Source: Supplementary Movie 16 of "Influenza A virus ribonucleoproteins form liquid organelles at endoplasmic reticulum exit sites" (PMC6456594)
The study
The authors image human cells infected with influenza A virus (strain PR8) to examine the cytosolic viral inclusions, spots where viral ribonucleoproteins (vRNPs: viral RNA, polymerase and nucleoprotein NP) gather, and test their physical properties.

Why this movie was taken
It is a fluorescence recovery after photobleaching (FRAP) experiment. A549 human lung epithelial cells were transfected with GFP-tagged NP and infected with PR8; the figure legend gives MOI 5 and 10-16 h of infection, the methods MOI 10 and 12 h. One cell is shown in a single grey-scale panel; bright signal is GFP-NP, used to label vRNPs. The cyan and purple boxes mark two areas of viral NP inclusions selected for FRAP, in which a small circular region is bleached by laser. The methods give about 2 s of imaging before the bleach and 60 s after, at three images per second, on a spinning-disk microscope at 37 °C. The printed clock runs from 0 to 66.83 s. Scale bar 10 µm.

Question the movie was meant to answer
What happens to the GFP-NP signal in individual inclusions after bleaching, and do the two boxed areas behave alike?

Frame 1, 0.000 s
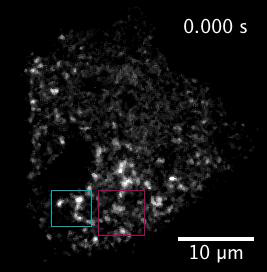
This lung epithelial cell is late in influenza infection, and its cytoplasm has filled with viral inclusions. The virus copies its eight RNA segments in the nucleus, where each is coated by NP and bound by a polymerase to form a vRNP. From other work, exported vRNPs travel with Rab11-bearing recycling membranes and gather near ER exit sites (PMC10695400), where the eight segments are thought to meet before packaging at the plasma membrane. GFP-NP reports where NP is concentrated; it cannot by itself separate assembled vRNPs from free NP.

Before the bleach, NP is held in many separate inclusions, from tiny puncta to bodies of about a micrometre. A broad, dim, fine-grained region almost free of inclusions, with rounded darker spots like nucleoli, is probably the nucleus still holding some NP. The larger inclusions crowd the cytoplasm on one side of it. The box beside a signal-free area holds a compact, bright punctum and a chain of bright inclusions that may be touching or linked; the neighbouring box holds fainter, more diffuse ones. The signal-free area is as dark as outside the cell, so it is more likely a large vacuole or a gap in the cell than nucleus.

Bleaching will destroy GFP fluorescence without removing the NP, so lasting return should come mainly from unbleached NP moving in. Fast return would suggest exchange or fusion, as in a liquid; lasting darkness would suggest tightly held material or little supply nearby. Whole inclusions drifting in could mimic recovery.

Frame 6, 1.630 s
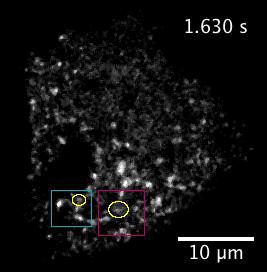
The laser has now bleached GFP-NP in one marked target per box, leaving NP there but no longer visible. Both targets kept their signal through 1.304 s and by 1.630 s had fallen to about a third of their starting brightness beside the signal-free area and about 60% in the neighbouring box. In the first box, the brightest member of the chain has faded, while the lower member and the separate punctum still glow. So NP is not mixing along the chain fast enough to share the loss within a third of a second, which leaves open slower exchange or a chain of merely touching inclusions.

A compact, bright punctum outside both boxes, near the cell edge just below them, goes dark in this same frame interval, to about a quarter of its signal. No circle marks it, but so abrupt a loss at that moment makes it probably a further bleached inclusion. A weaker cluster at the opposite side of the cell drops at the same time and could be another.

The neighbouring target lost less contrast because it began fainter and more diffuse. Dim signal left in both circles could be incompletely bleached NP, out-of-focus NP, or mobile NP that has already entered. The second circle is wider, about 2.7 versus 1.8 µm, so diffusive refilling could take longer there even with equal mobility.

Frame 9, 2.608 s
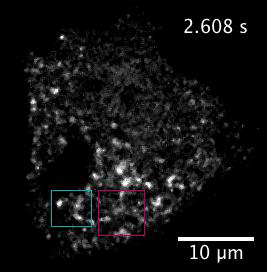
Unbleached NP is probably starting to re-enter the bleached inclusion beside the signal-free area. About a fifth of the lost fluorescence is back by 1.956 s, on the chain at and just below the target, and it persists through 2.608 s, still dimmer than before the bleach. The brighter link below the target suggests supply from the adjoining inclusions, but NP from the surrounding pool or a small shift of the chain could look the same. The lower member and the separate punctum remain bright, so any loss from them is too small to see.

The neighbouring target gains only a weak, irregular patch to the eye, yet it also regains roughly a quarter to a third of its smaller loss, so no difference between the two is established. The darkened punctum at the cell edge shows a similar early gain, although it has no obvious linked neighbour.

A shared quick step favours a common cause, such as mobile NP in the surrounding pool or GFP leaving a reversible dark state, which in other cells occurs over seconds (PMC4169462). It is therefore weak evidence for flow along the chain. Elsewhere, inclusions change outline while largely holding position, so local reshaping could also contribute.

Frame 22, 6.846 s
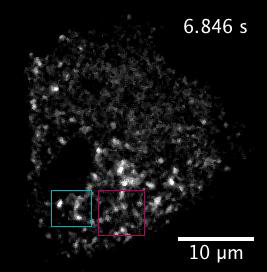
NP fluorescence has continued to return to the bleached inclusion beside the signal-free area, which has regained roughly a third of its loss. By 3.9 s its chain shows as a nearly continuous strand, and at 6.846 s the target is again a distinct elongated body, though its brightness varies between frames. This persistence makes exchange of NP, or refilling by small vRNP-bearing pieces, more likely than flicker alone. The lower member stays bright, so it shows no visible cost as a donor; the surrounding pool may contribute, and movement of the chain could still add signal.

In the neighbouring area, the bleached region as a whole has regained a similar share of its loss, but as small puncta that appear and shift without settling into one body. Similar amounts of NP are therefore returning in different forms, and passage of separate inclusions could supply the second.

Unbleached inclusions are also remodelling within seconds. Above the second box, neighbouring bodies become joined by a broad patch, while a curved inclusion farther along compacts, then appears as two spots. This could be fusion and fission, or inclusions overlapping and leaving focus; a single optical plane cannot decide.

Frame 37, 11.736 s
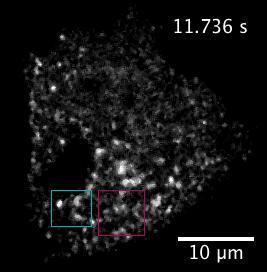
NP is now concentrated again in the bleached inclusion beside the signal-free area. Its chain remains a strand until about 10 s, then resolves into two bodies, and by 11.736 s the bleached one is rounder and about as bright as the lower member. The lower member now looks dimmer and more diffuse, the first hint that it may have donated NP, though leaving focus would look similar. The separate punctum stays compact and bright, so general photobleaching does not explain that dimming.

In the neighbouring area, a weak, grainy patch has occupied the middle of the bleached region since about 7.8 s, changing shape but persisting. This softens the earlier reading of mere passage: some NP is probably accumulating there, but without a compact body, refilling and small inclusions gathering look alike.

Above that box, the two large bodies keep their places while the signal bridging them fades, and the lower one stretches into a lobed bar. Contact there has therefore not led to lasting coalescence.

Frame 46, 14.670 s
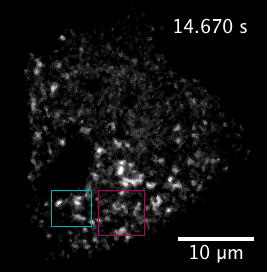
The bleached inclusion beside the signal-free area is holding the NP it regained. It stays bright while changing outline, and by 14.670 s it is a lobed body brighter than its lower neighbour, which has flattened into a dimmer bar. That fits a donor losing NP, but the separate punctum has also become dimmer and elongated, so it is a weaker control than the last note implied, and reshaping or focus could explain both.

In the neighbouring area, the weak patch persists, breaking into small curved pieces without rebuilding a compact body. The two areas still differ in how their NP reorganises, though they also differed before bleaching.

To the right of that area, an unbleached inclusion opens from an elongated body into a ring about 1.4 µm across, clearest from 14.344 s. Its NP may surround a membrane compartment, or several small inclusions may have lined up. The large bodies above remain distinct despite intermittent bridges, again without lasting coalescence.

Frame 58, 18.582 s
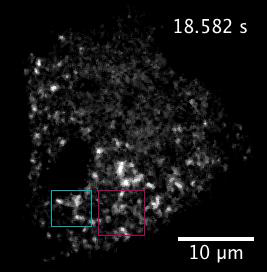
The inclusions beside the signal-free area are now connecting, which gives unbleached NP more possible routes into the bleached body. From about 15.3 s a strand again joins that body to its lower neighbour, and from about 17.3 s the formerly separate punctum stretches toward it, with a dimmer bridge between them at 18.582 s. These links could be vRNP-bearing membrane or merging inclusions, but small inclusions lining up would look similar. The bleached body dips slightly while its outline spreads, then brightens by about a fifth in the last second or so, as the bridge is present; the punctum's peak falls over the same interval. That timing fits NP passing from the punctum, although the whole cell brightens a few per cent at the end, so focus may contribute, and the bridge itself does not show direction.

In the neighbouring area, NP remains a shifting patch without a compact body, but its total has risen to roughly 80-90% of the pre-bleach level.

The ring to its right soon narrows to an elongated, lobed body, so the earlier suggestion of a membrane compartment is weakened; transient reshaping fits better. Above, the lower large body alternates between a bar and a bright spot with a dimmer arm, again favouring reversible rearrangement over lasting coalescence.

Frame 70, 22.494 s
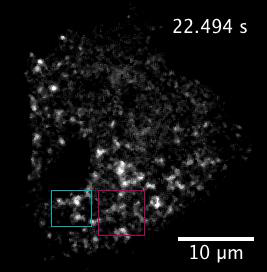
The bleached inclusion beside the signal-free area keeps its recovered NP, about 60% of the loss, while its connections loosen. The strand to the lower member fades and returns, and by 22.494 s the bleached body is compact and bright, with only a faint, broken link to the punctum. The punctum has meanwhile lost further signal and does not regain it when the bridge thins, so part of its NP may have gone to the bleached body or the surroundings; rearrangement out of focus would also dim it. The three have not rounded into one, so these contacts look reversible, although a strand slipping out of focus would also seem to break.

In the neighbouring area, NP still forms small, shifting pieces around a weak central patch, and its total has slipped back. About 20 s after bleaching, no compact body has been rebuilt there.

To its right, the inclusion reopens into a ring, clearest at 21.842 s and uneven by 22.494 s. Its return at the same site corrects the last note: NP around a persistent membrane compartment is again plausible, tilting in and out of the optical plane, though a cluster repeatedly rearranging remains possible. The large bodies above also border a dark gap, touching at times without coalescing.

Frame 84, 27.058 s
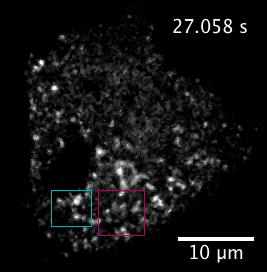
NP above the second box is now drawn into a connected outline around a dark space. The two large bodies, with a dim arch and side arm, close into a roughly triangular loop about 2.5-3 µm across, building from about 24.8 s and clearest from 26.4 s. The dark gap noted earlier may therefore be a compartment that vRNP-bearing membrane or inclusions line, but neighbouring inclusions linked in one optical plane would look similar. The bodies stay distinguishable along the loop, so they are connecting without rounding up as a freely coalescing drop would.

The smaller ring narrows, reopens around 25.4 s and becomes lobed again, which supports repeated reshaping or tilting at one site.

Beside the signal-free area, the bleached inclusion gains a little more, to nearly 70% of its loss, while the punctum ends at about 60% of its starting signal. The opposite trends over the last 13 s fit some transfer between them but do not demonstrate it. In the neighbouring area, NP persists as a mottled central patch, but its total has fallen to the level seen just after the bleach, so the earlier return there was not retained. A more compact body forms toward the ring, probably outside the bleached circle, so it is not clear recovery.

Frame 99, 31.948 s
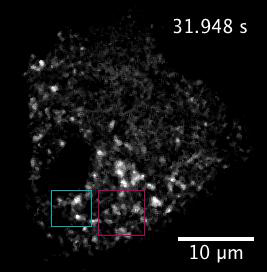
NP above the second box goes through another cycle of linking and separation. The dim arch of the triangular loop fades by 28.0-29.3 s, leaving the two large bodies and the side arm as an open V. By 31.948 s the side arm has thickened into a lobed body and the dark space has narrowed, but the three parts remain distinct. The dark space stays at the same site while its border changes, so a persistent compartment remains possible; shifting contacts between inclusions, or a tilting structure, fit as well.

The smaller ring stays closed, ending as a compact bright body.

Beside the signal-free area, the bleached inclusion keeps its NP, now about 70% of its loss regained. Its lower neighbour is compact and bright again at 31.948 s, so that neighbour's earlier dimming was largely reversible and is weak evidence that it donated NP. The punctum differs: it stays at roughly 60% of its starting signal, with only brief fluctuations, so it remains a possible donor, although some unbleached inclusions elsewhere fade similarly. In the neighbouring area, about 30 s after bleaching, total signal is still low and the central patch is splitting into small spots rather than rebuilding one body.

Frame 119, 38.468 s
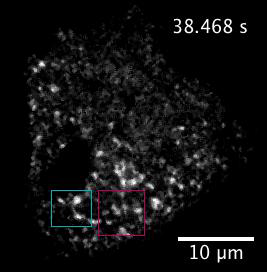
NP above the second box closes again into a loop around a dark space, at the same site as about 11 s earlier. The side arm joins the lower body along the base by about 36 s, a dim arch links them to the upper body, and the outline is clearest by 38.468 s. This return shifts the balance back toward a persistent compartment or scaffold that vRNP-bearing material lines, perhaps membrane, although inclusions repeatedly touching in one plane could still look similar. The parts are still not rounding into one drop.

Beside the signal-free area, the bleached inclusion stays compact and continues to brighten, to roughly 80% of its loss about 37 s after bleaching. A thin strand again runs to its lower neighbour, which shows no lasting loss. The punctum is elongated and still far dimmer than at the start, so its loss has lasted.

In the neighbouring area, the small spots merge into a broad, mottled patch around 35-37 s, then separate into a short oblique body and a dimmer piece. The splitting noted earlier was therefore reversible, and total signal is rising again; NP keeps rearranging there without rebuilding a stable inclusion.

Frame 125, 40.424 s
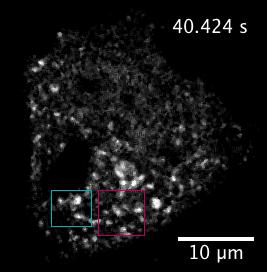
NP above the second box is rearranging from an open loop into a rounder, partly filled body. Grainy signal enters the dark space by 38.8 s, a ring about 2-2.5 µm across stands out around 39.8-40.1 s, and by 40.424 s its interior is mottled, with one edge brightest. The base splits into a compact body and an oblique one reaching the side arm. If vRNP-bearing material coats a compartment, its curved surface passing through focus could fill the loop this way; small inclusions moving inward would look similar. The dark space is therefore not a fixed NP-free zone, and the filling alone does not show coalescence.

Beside the signal-free area, the bleached inclusion is at its brightest since the bleach, with about 80% of its loss regained after some 38 s; unbleached inclusions of similar starting brightness hold about this fraction of their signal by now, so refilling looks nearly complete. The strand to its lower neighbour breaks while a dim bridge to the punctum returns. In the neighbouring area, the oblique body loosens, branches briefly and compacts again, and total signal climbs further, so NP is gathering there but its shape is still unstable.

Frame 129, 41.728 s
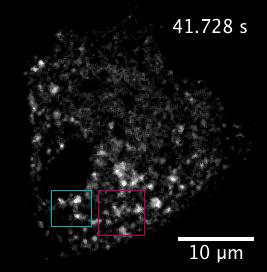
NP above the second box leaves its rounded arrangement within about a second. The body reopens briefly at 40.750 s, fills with grainy signal by 41.076 s, then loses its far edge, so that by 41.728 s it is an irregular lobed cluster joined by a dim diagonal link to the bodies at its base. Those two base bodies stay distinct throughout. The filling noted last time was therefore transient and did not lead to coalescence. A coated compartment moving through focus remains possible, but small inclusions loosely clustered and constantly rearranging fit equally well over this short interval. The smaller ring's site stays a compact body.

Beside the signal-free area, the bleached inclusion stays bright about 40 s after bleaching. Its strand to the lower neighbour returns around 41.1 s and is gone again by 41.728 s, while the punctum stays elongated and dim without a clear change in brightness, so contacts still come and go without a visible transfer at each touch. In the neighbouring area, the oblique body spreads into a dimmer, branched patch that reaches toward the body near its edge, again without stable rebuilding.

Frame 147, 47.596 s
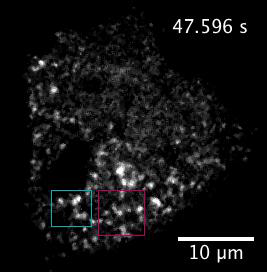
NP in the neighbouring bleached area has built back almost to its starting amount. Averaged over the bleached circle, signal rises from about 44 s to roughly 95% of the pre-bleach level, though NP is arranged differently from before: the patch opens into a thin curved strand reaching toward the edge body around 46.6 s, then contracts to a short oblique body. Incoming inclusions could account for this as well as exchange, and unbleached regions of that size commonly vary by 10-20%, so it shows that NP can return, not how.

Beside the signal-free area, the bleached inclusion remains bright about 46 s after bleaching but has slipped from its maximum to roughly three-quarters of its starting signal, as unbleached inclusions also tend to do. The strand to its lower neighbour reforms, and the punctum ends compact, slightly brighter and separate.

NP above the second box returns to a loop within about a second and largely keeps it for the next five. By 42.7 s an outline about 2.5-3 µm across again surrounds a darker interior, and although that interior turns grainy and the outline dents, it is still recognisable at 47.596 s. This repeated return to one site makes loose, random clustering less likely than the last note allowed. It favours vRNP-bearing material arranged around a persistent compartment or scaffold, though GFP-NP cannot show whether that is membrane. The parts still do not round into one drop.

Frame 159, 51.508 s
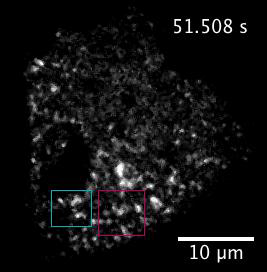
NP above the second box keeps its loop for another four seconds, and the two large bodies now spread along its edge. From about 48.2 s the upper body lengthens down one side and meets the base, so NP forms a thick, nearly continuous band around a dimmer interior. The far side is clear at 48.9-49.6 s, then weakens, leaving an L-shaped or crescent-like band by 50.9-51.5 s. Spreading along a curve instead of rounding up fits vRNP-bearing material held on a surface, probably membrane, with the far edge thinning or leaving focus. It also makes the two bodies less separate than earlier notes described, though their joining may again be temporary.

Beside the signal-free area, the bleached inclusion links to its lower neighbour around 50.2 s, then becomes broader and somewhat dimmer, probably by reshaping.

In the neighbouring area, about 50 s after bleaching, the oblique body widens into a curved, lobed patch. NP remains gathered there, still without a compact form.

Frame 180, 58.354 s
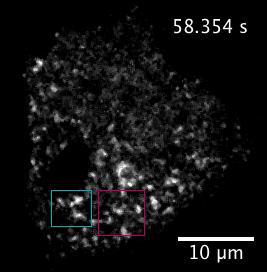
NP above the second box stays arranged around the same dim interior for another seven seconds and ends more evenly spread along its edge. The far side, thinning in the last note, is back by 52.8 s, so that loss was temporary. The interior turns grainy and the outline lobed around 54.8 and 57.4 s, but by 58.354 s a ring about 2-2.5 µm across stands out, and the upper body has spread into an arc. NP redistributing along a curve without rounding up again fits vRNP-bearing material on a persistent surface, probably membrane, though tilt through focus could also even out the ring.

Beside the signal-free area, the bleached inclusion remains bright about 57 s after bleaching. It joins its lower neighbour in a C shape around 56-57.4 s, then largely separates and extends toward the punctum.

In the neighbouring area, the patch alternates between a compact spot and a curved strand, so NP does condense there briefly, but still without a stable inclusion.

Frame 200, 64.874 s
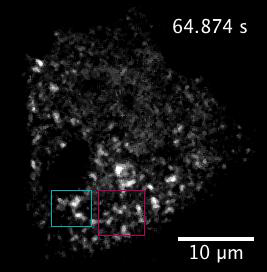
NP above the second box gathers back into two unequal bodies on the same loop. By 59.3 s the upper arc has condensed into a compact bright body, and it stays that way to 64.874 s. NP along the base forms a separate bar, while the far side remains dim but recognisable. This corrects the last note's emphasis on NP spreading without rounding up: NP here both spreads and re-condenses, within about a second. The loop outlasting both states still favours a persistent surface, probably membrane, along which vRNP-bearing material shifts, though tilt through focus could also change how evenly it appears.

Beside the signal-free area, the bleached inclusion is still distinct about 63 s after bleaching, though dimmer than at its best. It joins its lower neighbour in a C shape through about 61.6 s, separates, then is linked again by a thin strand at the end, so the contact remains reversible.

In the neighbouring area, the signal that had nearly returned falls back as NP ends in small, dimmer pieces. Measured against its own loss, each area now has about half back. They therefore still differ in form, compact body against scattered pieces, more than in the share of NP regained, and their different starting structures and bleached areas prevent attributing the difference to NP mobility alone.

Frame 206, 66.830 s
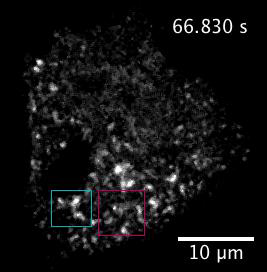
The infection ends the recording with NP still rearranging and the two bleached areas still different in form. Beside the signal-free area, the bleached inclusion remains a distinct bright body about 65 s after bleaching; the punctum reaches toward it around 65.5-65.9 s, then is compact and separate again, while a dim strand joins the lower neighbour. In the neighbouring area, NP ends as a small spot beside a diffuse patch. Each has about half of its lost fluorescence back, and so does the darkened punctum near the cell edge, which has stayed compact at its site. Return at all three fits NP or small vRNP-bearing pieces entering from neighbours or the surrounding pool. The movie therefore shows dynamic, fluctuating return, but shape changes and drift prevent reading a single NP mobility from it.

Above the second box, the loop's far side fades into a grainy patch by about 65.9 s, leaving two bright bodies with a dim link. The persistent surface proposed earlier remains possible but unproven; after a minute of repeated contact, these bodies still have not coalesced into one lasting drop.

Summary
Late in infection, vRNPs leave the nucleus and gather in cytosolic inclusions; other work links them to Rab11 membranes and ER exit sites (PMC10695400). In this cell, GFP-NP marks many such inclusions around a dim, grainy region that is probably the nucleus. Between 1.304 and 1.630 s the laser bleached one marked target per box, and an unmarked punctum near the cell edge went dark at the same moment. About 20-30% of each target's loss was back by 1.956 s. Beside the signal-free area (cyan box), NP then rose gradually: about 45% of the loss by 11.736 s, 60% by 20 s and 80% near 39 s, then about 50% at the end, always as a distinct body with intermittent links to neighbours. The other area (purple box) regained over half by 18 s, fell back by 27 s, returned almost to its starting level at 44-56 s and ended near 50%, without a lasting compact body. The cell-edge punctum regained about half. Unbleached inclusions also remodelled within seconds; above the purple box, NP kept rearranging around a dim space. NP or small vRNP-bearing pieces probably move between inclusions and their surroundings, but the images do not identify the route.

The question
The movie answers partly. GFP-NP signal returns in both areas, so the NP is not all locked in place. The two areas behave differently in time and form: the cyan-box inclusion rises steadily and stays a body (1.630, 6.846, 11.736, 40.424 and 66.830 s), while the purple-box area fluctuates and stays fragmented (11.736, 27.058, 47.596 and 66.830 s). They do not differ clearly in the final share regained. Unbleached regions also vary, by 10-20% over the larger circle and more over the smaller one, so late rises and falls need not be exchange. The first quick step, shared by all targets, may include GFP leaving a reversible dark state (PMC4169462). Return fits mobile material, as in a liquid-like inclusion, but drifting inclusions could mimic it. The targets differed in brightness, compactness and bleached area, with one of each, so I give no rate constant or mobile fraction. Earlier FRAP on these small, moving inclusions also gave highly variable recovery (PMC10154025).

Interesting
1. NP above the purple box surrounds a dim interior that keeps its site while the bright parts of its border change; it is faint already before the bleach, best enclosed at about 24-42 s, and open on one side at the end (27.058, 38.468, 47.596 and 58.354 s). vRNPs may line a persistent membrane or scaffold, but clustering or focus could mimic this. Confidence is moderate that the site persists, low that it is membrane. Fast volumetric imaging with Rab11, ER and ER-exit-site markers, then correlative electron microscopy, would test it.

2. The separate punctum in the cyan box lost about 40% of its signal between 13 and 28 s and never regained it, while the bleached inclusion, bridged to it from about 17 s, brightened. It may have donated NP, yet these neighbours touch and separate for a minute without lasting coalescence. Confidence is moderate for the opposite trends, low for transfer, since some unbleached inclusions fade as much. In other work, ER contacts support fusion and fission of inclusions (PMC10695400). Photoconverting the punctum would show whether NP crosses during contact; perturbing Rab11 would test its role.

3. Most bright inclusions, including puncta near the cell edge beyond the signal-free area, remain within about a micrometre of their sites through 66.830 s while changing shape. They may be anchored, perhaps to ER exit sites. Confidence is moderate for the confinement, low for the anchor, because tracking by brightness can swap neighbours. Three-dimensional tracking with ER-exit-site markers would test this; nocodazole is already known to reduce inclusion movement (PMC10154025), so anchoring should be tested by disrupting ER exit sites as well as microtubules.

